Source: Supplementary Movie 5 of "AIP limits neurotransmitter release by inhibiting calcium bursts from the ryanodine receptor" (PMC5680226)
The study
The authors work with the nematode C. elegans and study AIPR-1, the worm relative of the human protein AIP, and its role in neurotransmitter release. They compare single and double mutants of aipr-1, of the ryanodine receptor gene ryr-1 and of unc-2, which encodes a presynaptic voltage-gated calcium channel (CaV2), using synaptic recordings, calcium imaging and behaviour.

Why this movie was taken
It is one of six movies of the thrashing assay, one per genotype. This one shows an unc-2(e55) loss-of-function single mutant, with aipr-1 intact. A single young adult hermaphrodite was placed on an unseeded agar plate, covered with about 60 µl of M9 buffer and given 1 min to recover. It was filmed in greyscale through a stereomicroscope, with no fluorescent marker. Recording was at 15 frames per second for 1 min; this file has 150 frames, and its playback timing is not stated. A motorized stage automatically keeps the worm near the centre, so the background can shift. One thrash is one head bend toward one side of the body axis. No scale bar or clock is given.

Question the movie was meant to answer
How does a worm lacking normal unc-2 function move in liquid, and how often does it thrash?

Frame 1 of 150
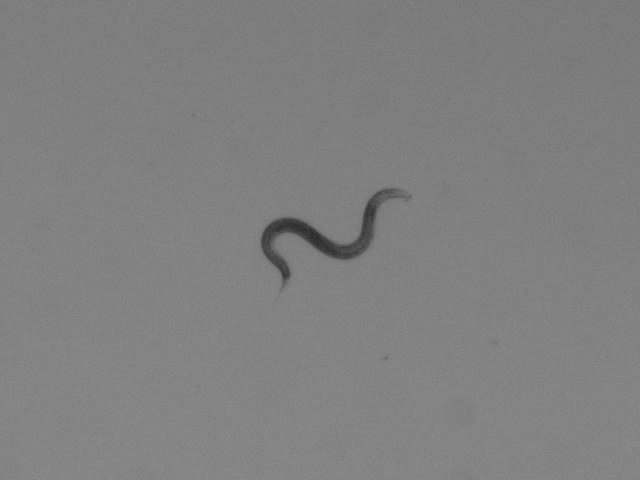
This worm's body bends when motor neurons along the nerve cords release transmitter onto body-wall muscle. Acetylcholine contracts muscle on one side while GABA relaxes the opposite side, and passing that alternation along the body makes a travelling wave. Release is triggered by calcium entering the presynaptic terminal, largely through CaV2 channels whose pore-forming subunit is UNC-2. Ryanodine receptors (RYR-1) can add calcium from internal stores, and AIPR-1 is being tested as a regulator of release. Here AIPR-1 is intact but UNC-2 function is lost, so the movie asks how well the remaining calcium sources, probably including EGL-19 (CaV1) channels and internal stores, can drive thrashing.

In this frame the neuromuscular system is holding clear alternating bends: the pale, blunt head curves one way, the midbody bends in opposite directions, and the posterior turns again before the whip-like tail. Muscle therefore still shortens differently on the two sides, and the worm is neither limp nor straight. The dark gut fills most of the trunk. Wild-type worms in liquid usually swim with shallow, C-shaped bends, so this tightly curved, multi-bend posture looks more like crawling. A single frame cannot show whether the wave is moving or stalled.

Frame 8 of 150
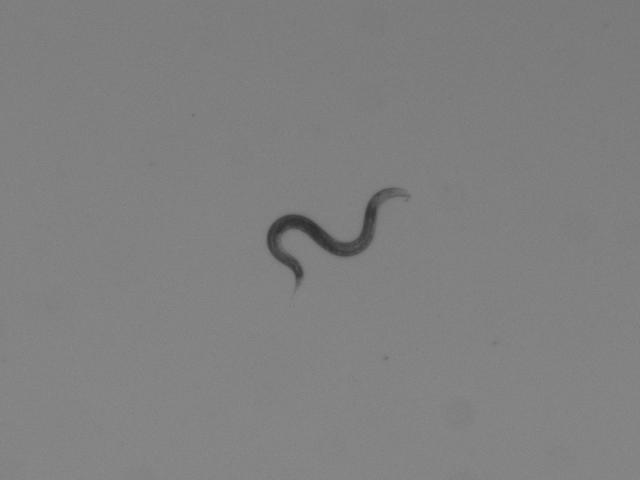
The motor circuit keeps nearly the same bend pattern, with one slow change at the rear: the tail swings steadily in under the midbody and the posterior curve tightens, drawing the hind end slightly toward the head. Muscle on the inner side of that curve is probably still shortening, or the opposite side is lengthening. The head stays curved to the same side and its tip hardly advances, so there is no thrash and no clear forward progress.

Seven frames span about 0.5 s if the recording rate was kept, and longer if frames were skipped. Wild-type worms swim at nearly two cycles per second, so their head would normally have reversed by now. This slowness fits weak calcium-triggered release without UNC-2, which would make switching between sides sluggish while residual release and muscle excitability sustain the posture. A spontaneous pause could look similar over so short an interval.

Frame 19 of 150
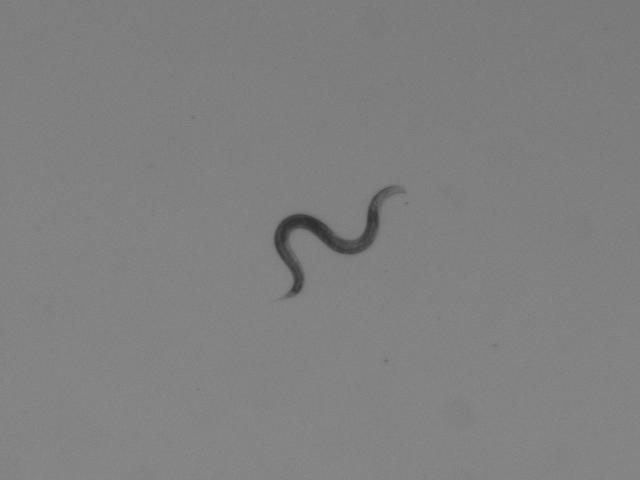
The motor circuit is moving a slow wave from tail to head, so the worm is probably starting a weak reversal. The tail tip, which pointed straight back, has gradually curled to the opposite side. The tight bend in front of it has opened and now lies farther from the tail, while the midbody bends edge toward the head. The head keeps its curve but draws back slightly from a speck that was at its tip. This refines my last note: the posture is changing by slow propagation, not simply being held.

In other work, backward waves are driven by A-type motor neurons under AVA-class command interneurons, and the rhythm of those motor neurons itself depends partly on UNC-2. Loss of the channel could therefore slow the rhythm as well as transmitter release; this movie cannot separate the two. About 0.7 s has passed at the recording rate, still without a thrash.

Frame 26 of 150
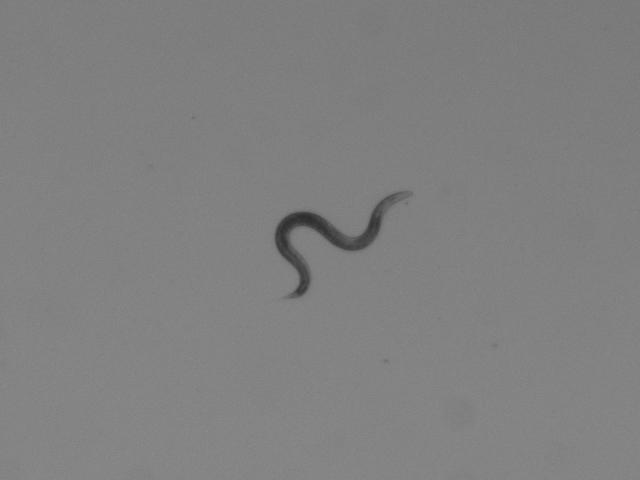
The head muscle now lets go of part of the bend it has held since the start, fairly quickly. The head keeps its curve until about frame 22, then opens within some 0.2 s at the recording rate, losing nearly half of its bend. The tip straightens and reaches past the nearby speck, but the base of the head stays curved to the same side. Tension between the two sides is probably evening out, through relaxation of the inner muscle, contraction of the outer muscle or both, under nerve-ring motor neurons. The head has not crossed the axis, so this is a partial unbending and does not count as a thrash.

Behind it, the midbody bends creep headward by only about 2 to 3% of body length and the bend near the tail deepens, which supports the tail-to-head wave. The tail tip shifts slightly toward the head instead of backing away, so the reversal so far is a direction of the wave and not effective backward travel. The head can therefore change shape in a fraction of a second without normal UNC-2, while the body wave stays slow; the delay lies more in starting a change than in making it.

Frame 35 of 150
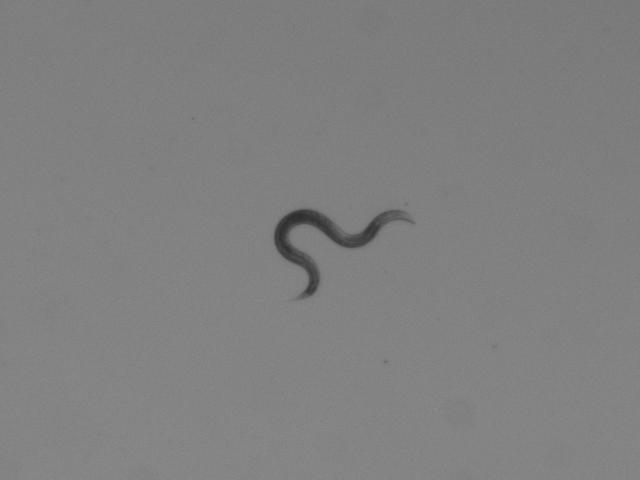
The head muscle now rebuilds the bend it had just released, on the same side. The head regains most of its earlier curve within about 0.4 s at the recording rate, by frame 32, and then holds it, so the released muscle is shortening again instead of the opposite muscle taking over. At the same time the bend just behind the neck opens, which tilts the neck and carries the whole head down past the nearby speck. Because the head never crossed the axis, this is at most one slow head bend and not a side-to-side cycle.

The opening of that anterior bend belongs to the wave. Its rear edge moves headward as curvature of the midbody arch advances into it, the arch tightens slightly, and the curve near the tail deepens and also shifts headward. The tail-to-head wave therefore runs through the whole trunk, although the head's brief opening and rebending are not simply passed on from behind and may be added by nerve-ring motor neurons. Contraction can still be initiated without normal UNC-2, but here it restores the old bend and does not switch sides.

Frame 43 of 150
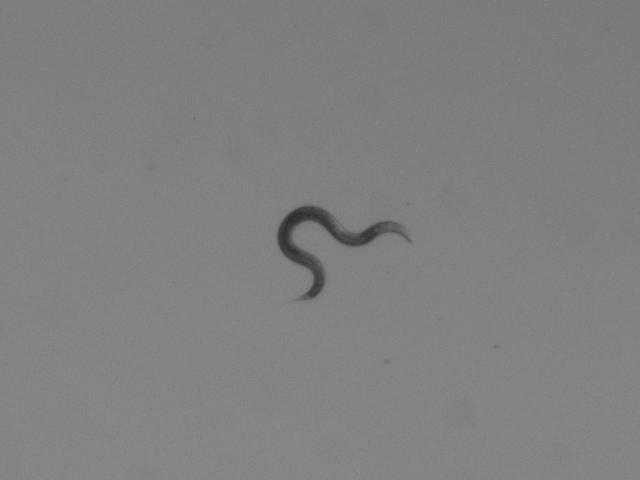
The head muscle holds its bend while the body wave carries the head farther to one side. The head's own curve hardly changes, but the opposite bend behind the neck keeps flattening, so the tip swings steadily toward the side it already faces. Tonic drive, or muscle activity that outlasts it, probably keeps the inner side short. The head opened only in part at frame 26, and for the 1.1 s since then at the recording rate no stroke to the other side has followed; a wild-type worm would have completed about two full swim cycles.

A deep bend held this long suggests that timing is hit harder than the ability to shorten. In other work, EGL-19 carries the main depolarizing current of body-wall muscle action potentials (PMC8937234), so muscle could still contract well once weak synaptic input has excited it. The slow step would then be neural switching between sides.

The trunk has not paused: the edges of the midbody arch move headward by about 3 to 4% of body length, a little faster than before, while the tail tip barely moves. Head swing and body wave therefore go together, although searching with the head could add to it.

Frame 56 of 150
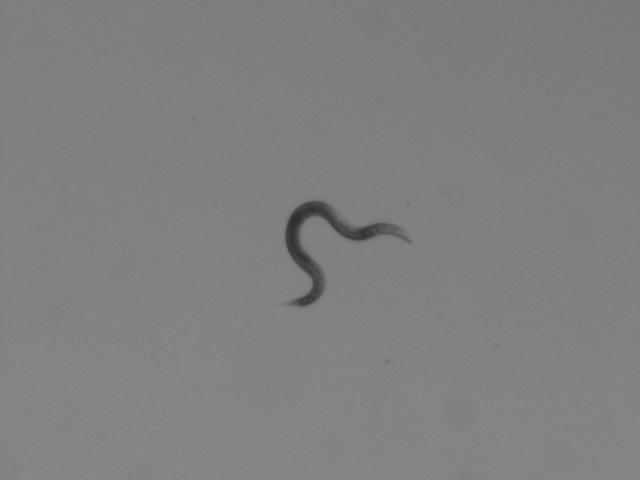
The motor circuit first almost holds still, then the head muscle begins to let go. From frame 43 to 55 the head keeps its bend, deepening slightly near the tip, and the tail-to-head wave slows, most of all in the rear trunk. Then the head opens by more than a third between two recorded frames and the tip returns near its frame 43 position. The inner muscle probably relaxes as its calcium activity ends, perhaps helped by opposing muscle and cuticle elasticity. The head remains curved to the same side, so this is a partial return stroke and not a bend to the other side.

The body changes in the same step: the midbody arch opens, the trunk behind it straightens, and the tail extends outward beyond the posterior curve. Head and trunk letting go together points to one coordinated wave that resumes after a slow spell. The step probably looks more abrupt than it was, because the recording seems to lose about one frame here, as it does once a second when the stage is re-centred. Movement without normal UNC-2 is still uneven, with a long hold followed by a faster shift, which suggests intermittent motor drive.

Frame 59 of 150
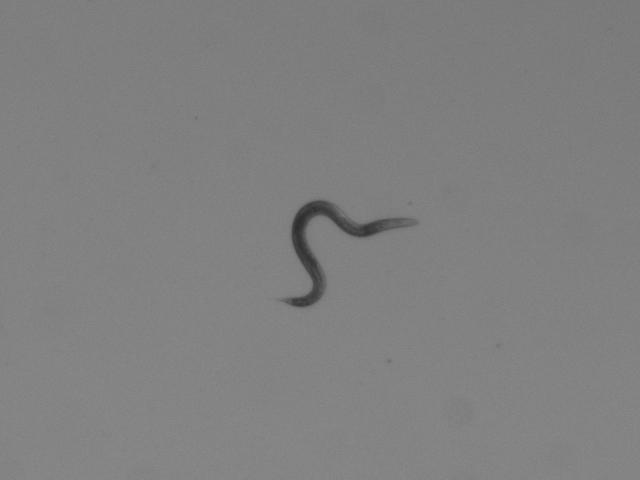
The head muscle continues the unbending that began after frame 55. The hook opens step by step, by about 10 degrees per frame, until the head lies almost straight in line with the neck. From the held bend this takes about 0.3 s, roughly twice as fast as the same bend was rebuilt after frame 26; between the two it was simply held for more than 1.5 s. In other work, normal worms also straighten faster than they bend (PMC8560089), so this asymmetry need not come from losing UNC-2. The inner muscle is probably relaxing while muscle on the opposite side starts to pull; elastic recoil alone could also straighten the head. The head has not clearly curved to the other side, so no opposite thrash counts yet.

The midbody arch shifts slightly headward, the trunk behind it straightens, and the tail tip extends a little farther outward, while the posterior curve stays nearly in place. This supports a continuing tail-to-head wave, and the head may be straightening as the neck's opposite bend replaces its own. Coordinated switching thus remains possible without normal UNC-2 function, perhaps with remaining calcium sources supporting release, but it comes after a long delay.

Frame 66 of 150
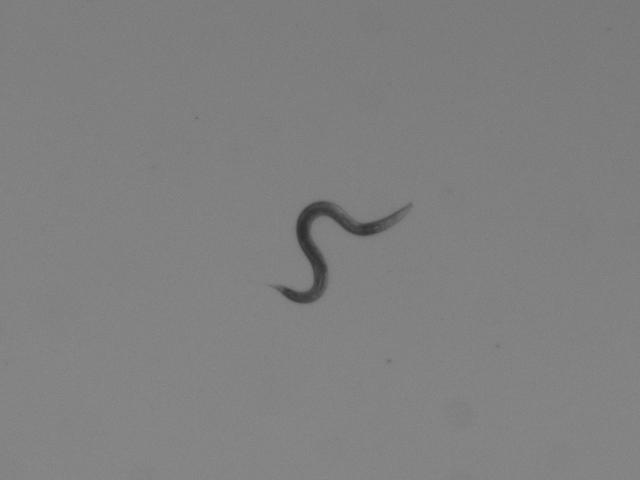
The head muscle has now switched sides, giving the first bend of the movie opposite to the starting one. The head, almost straight at frame 59, swings smoothly across the axis until head and neck form one continuous, shallow curve, over about 0.5 s at the recording rate. Muscle on the newly inner side is probably shortening as the other side relaxes; elastic recoil could straighten a head but would hardly bend it past straight. It is a weak thrash, perhaps still building.

The neck bend and midbody arch creep headward and the head tip draws back slightly, so the head appears to inherit the neck's curve, as expected of a tail-to-head wave. At the rear, the tail swings inward and the posterior curve rounds out.

This first side change comes after about 4.3 s, when wild-type worms would have swum roughly eight cycles. Alternation therefore survives impaired UNC-2, but its rhythm is very slow.

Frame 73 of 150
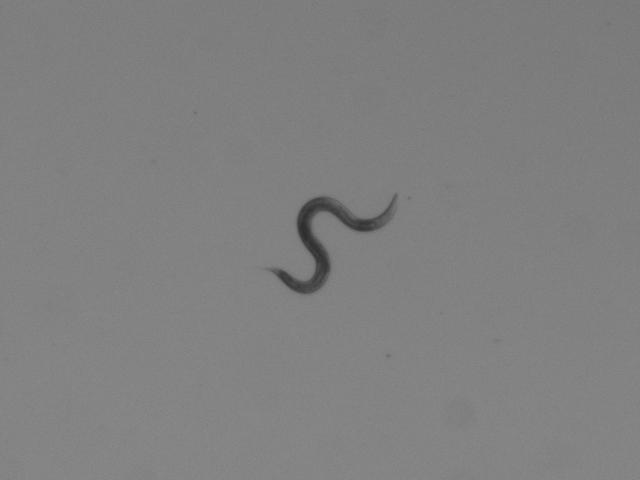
The head muscle is deepening its new bend, turning the weak thrash into a clear one. The shallow head-neck curve tightens gradually into a hook and the tip pulls away from the nearby speck, with no sudden jump. Muscle on the inner side is probably still shortening, recruited by motor neurons that release transmitter without normal UNC-2. The head was almost straight at frame 59, so this stroke has taken about 0.9 s at the recording rate and is still building; a wild-type worm would have completed nearly two full cycles.

The neck bend shifts little, but the rear edge of the midbody arch moves headward by about 4% of body length, faster than this wave's average. At the rear, the posterior curve deepens and the tail tip now bends clearly the opposite way, so a new bend is starting at the tail just as the head takes up the opposite one. Head and tail therefore change as two ends of one tail-to-head wave. Building this bend is slower than the release that preceded it, which again fits drive that comes in bouts, although slow head steering is also possible.

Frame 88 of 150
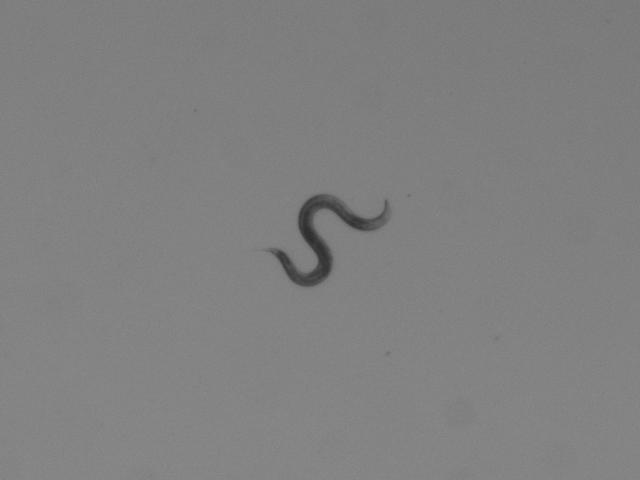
The head muscle keeps building the same bend and gradually approaches a plateau. The hook tightens and its tip draws farther from the nearby speck, mostly by about frame 81, then changes little. The stroke has lasted about 1.9 s since the near-straight head of frame 59. It needed much longer than the 0.4 s in which the head regained its first bend after frame 26, but that earlier bend had been released only in part, so the two are not comparable and no rhythm can be read from them. Muscle on the inner side probably stays shortened because the switch to the other side is delayed.

The midbody arch barely moves relative to the background. At the rear, the posterior curve tightens into a U and creeps headward, while the tail swings in and the opposite bend sharpens at its base. This is probably the next bend of the tail-to-head wave, so the cord circuit remains active despite impaired UNC-2. The body otherwise stays nearly in place; a wild-type worm would have swum nearly two cycles in this 1 s interval.

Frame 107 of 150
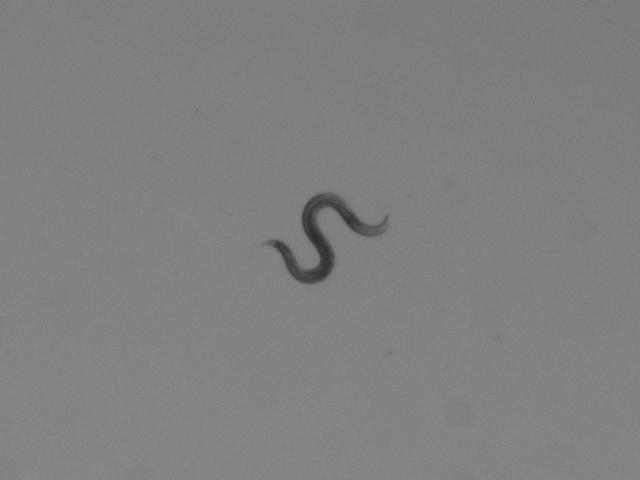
The head muscle holds its second bend while the neck's opposite curvature takes over the region behind it. The head tip sinks back and away from the nearby speck, mostly by about frame 101, yet the front of the head stays as strongly curved as before, slightly more so around frames 102 to 106. The hook therefore shortens from its base, as the bent region shrinks from about the front 26% of the body to 21%. The head keeps curving the same way, so no new thrash counts.

This is the slow tail-to-head wave reaching the head: the midbody arch and posterior U creep slightly headward, and the bend at the tail base becomes rounder, which supports that tail curve as the next bend of the same wave. The head bend is running out at the tip, and its muscle shows no clear sign of relaxing yet. The cord circuit thus keeps the bends in order without normal UNC-2, but barely advances them in about 1.3 s at the recording rate, when a wild-type worm would have swum more than two cycles.

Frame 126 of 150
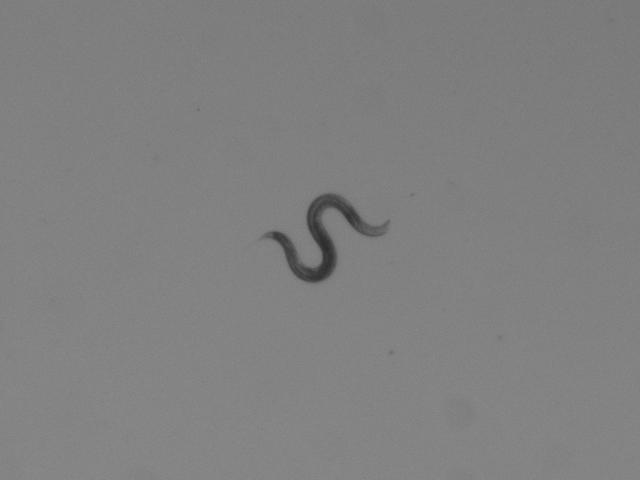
The motor circuit slows again, holding its alternating bends while the tail-to-head wave creeps at about half its average pace. The head bend now begins to ease as its tip sinks toward the neck's line, but it keeps curving the same way, so no thrash is added. At the rear, the bend at the tail base grows rounder and the tail tip droops around it, while the midbody arch edges headward only slightly relative to the background.

Muscle is still recruited at the tail, then, but the wave advances only 2 to 4% of body length in 1.3 s. In other work, worms lacking UNC-2 keep more than half of the wild-type rate of spontaneous release events, with EGL-19 and the ryanodine receptor driving a separate pool (PMC10023163). That residue could sustain muscle tone without switching sides promptly; an inactive behavioural state would look similar.

The head crossed sides about 4 s ago at the recording rate, after a first dwell of similar length. One crossing in over 8 s, where a wild-type worm would have swum roughly 16 cycles, points to a severe loss of rhythm and not to paralysis.

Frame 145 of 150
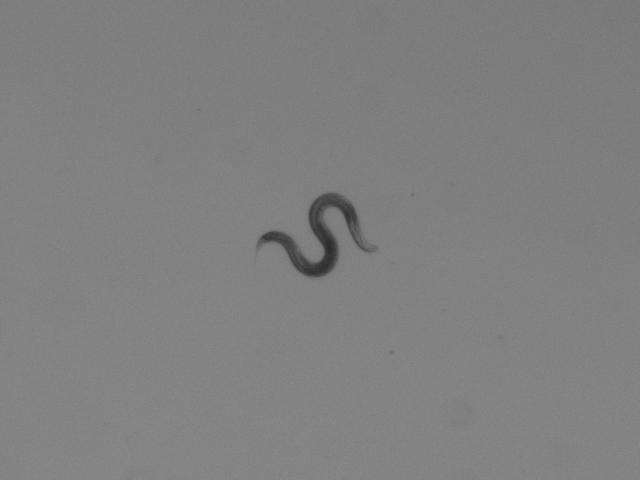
The motor circuit is slowly starting the head's return stroke, again as part of the tail-to-head wave. The neck swings toward the inner side of the midbody arch, a little faster after about frame 132, so the arch's curvature spreads headward while the old bend shrinks to a small hook at the tip. Neck muscle on the arch's side is probably shortening as the opposite side relaxes. The tip still curves the old way, so no second crossing counts yet.

At the rear, the tail tip swings further round and the tail-base bend becomes a deeper, broader curve, while the posterior U keeps its depth and the midbody arch tightens. Both ends changing together supports one coordinated wave over independent head searching, and shows the slow spell before it was a delay.

Without normal UNC-2, the bend order survives but the head has crossed only once in about 9.6 s, when wild-type worms would have swum roughly 18 cycles. With the frames lost at stage corrections, the true rate is slightly lower.

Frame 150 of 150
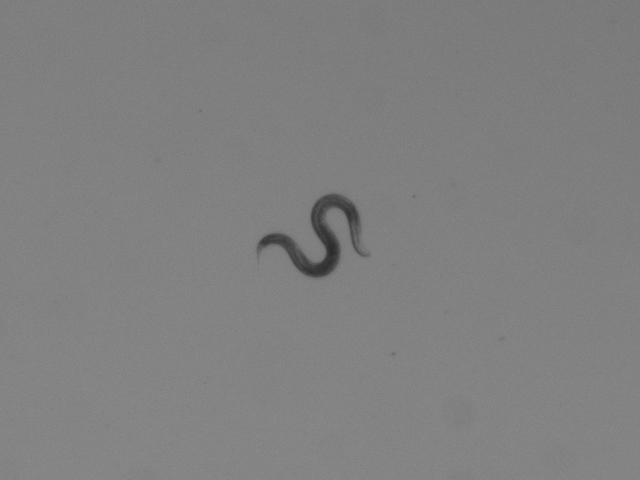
The head's return stroke continues but is unfinished when the movie ends. The neck swings smoothly toward the inner side of the midbody arch, carrying the head tip with it, so the arch's curvature spreads farther headward. Neck muscle on that side is probably still shortening as the opposite muscle lengthens. The tip keeps a small hook the old way, so no second crossing counts. The tail tip also curls further round in this 0.3 s, deepening the newest bend, while the trunk between changes little; the wave still advances at both ends.

Over about 10 s at the recording rate, this worm held one deep bend on each side and crossed once, when wild-type worms would have swum nearly 20 cycles. Residual release without normal UNC-2 thus appears enough for deep, ordered bends but not for fast alternation. One worm cannot separate slow motor-neuron rhythm, weak transmission and behavioural inactivity, and AIPR-1's role needs the other genotypes.

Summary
Motor neurons bend this worm by releasing acetylcholine and GABA onto body-wall muscle, normally triggered largely by calcium entering through UNC-2 channels. With that channel impaired, the worm still formed deep, alternating bends, but changed them very slowly. Times assume 15 frames per second; about one frame seems to be lost each second when the stage is re-centred, so real times are some 6% longer. The head released nearly half of its starting curve by about 1.6 s (frame 25), regained it on the same side by about 2.1 s (frame 32) and held it until about 3.6 s (frame 55). It was almost straight by 3.9 s (frame 59) and had crossed to the other side by 4.4 s (frame 66). That second bend built until about 5.8 s (frame 88) and was then held while it shortened from its base. The neck's return stroke was unfinished at 10 s.

Meanwhile bends crept from tail to head at about 4% of body length per second, unevenly: the arch near the tail at the start lay just behind the neck at the end, and a new bend formed at the tail as the head changed sides. The worm's centre shifted backward by only about 6% of its length. Residual release, probably supported by other calcium sources and muscle excitability, appears enough for ordered bending but not rapid switching.

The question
This unc-2 worm moves by slow, deep, multi-bend undulation with long dwells. It made at most one head bend to each side and crossed the axis once in about 10 s (frames 1, 59, 73 and 88), with a return unfinished at frame 150. That is roughly 6 to 12 thrashes per minute, depending on whether the bend regained on the starting side counts. In the paper's wild-type movie of the same length, the head switches sides about 40 times, or about two full cycles per second. Another laboratory, counting bends at the middle of the body, reports 5.4 thrashes per minute for unc-2(e55) and about 125 for wild type (PMC7606450).

The movie answers how this worm moves clearly, but how often only roughly, because it shows one animal and too few strokes. It cannot reveal the cause or AIPR-1's role. The paper's movie of a worm lacking both unc-2 and aipr-1 bears on the second point: that head also switches sides about 40 times, although its posture is not normal. Slow switching is therefore not an unavoidable result of losing UNC-2, and intact AIPR-1 probably restrains what the remaining calcium sources can do; one worm per genotype cannot prove it.

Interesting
First, the wave ran tail to head throughout, yet the worm barely moved backward. The direction is certain here; a bias toward AVA and A-type motor neuron activity is a guess, and the small displacement may just be slip of a slow wave in liquid. In other work, unc-2(e55) weakens the rhythm of A-type motor neurons themselves (PMC5780044), which could make such a wave slow. Scoring wave direction in many worms, with calcium imaging of AVA and AVB, would test it.

Second, the worm kept a crawling-like, S-shaped posture in liquid, with a wavelength of about two-thirds of the body and body curvature nearly three times that of the wild-type movie. It may not switch to the swimming gait, perhaps through altered modulatory signalling, or slow drive alone may let bends deepen. The posture is clear, the cause unknown. Comparing gaits across fluid viscosities, with serotonin or dopamine treatment and neuron-specific unc-2 rescue, would help.

Third, the first head bend was held for more than 1.5 s and then released in about 0.3 s (frames 55 to 59), while the second was held for seconds and ran out at the tip. The jump between frames 55 and 56 is probably exaggerated by a lost frame, and normal worms also straighten faster than they bend (PMC8560089), so only the long hold looks unusual. It could reflect intermittent motor drive or prolonged muscle calcium activity. Timestamped, faster filming with muscle GCaMP would show whether calcium stays high through the hold.

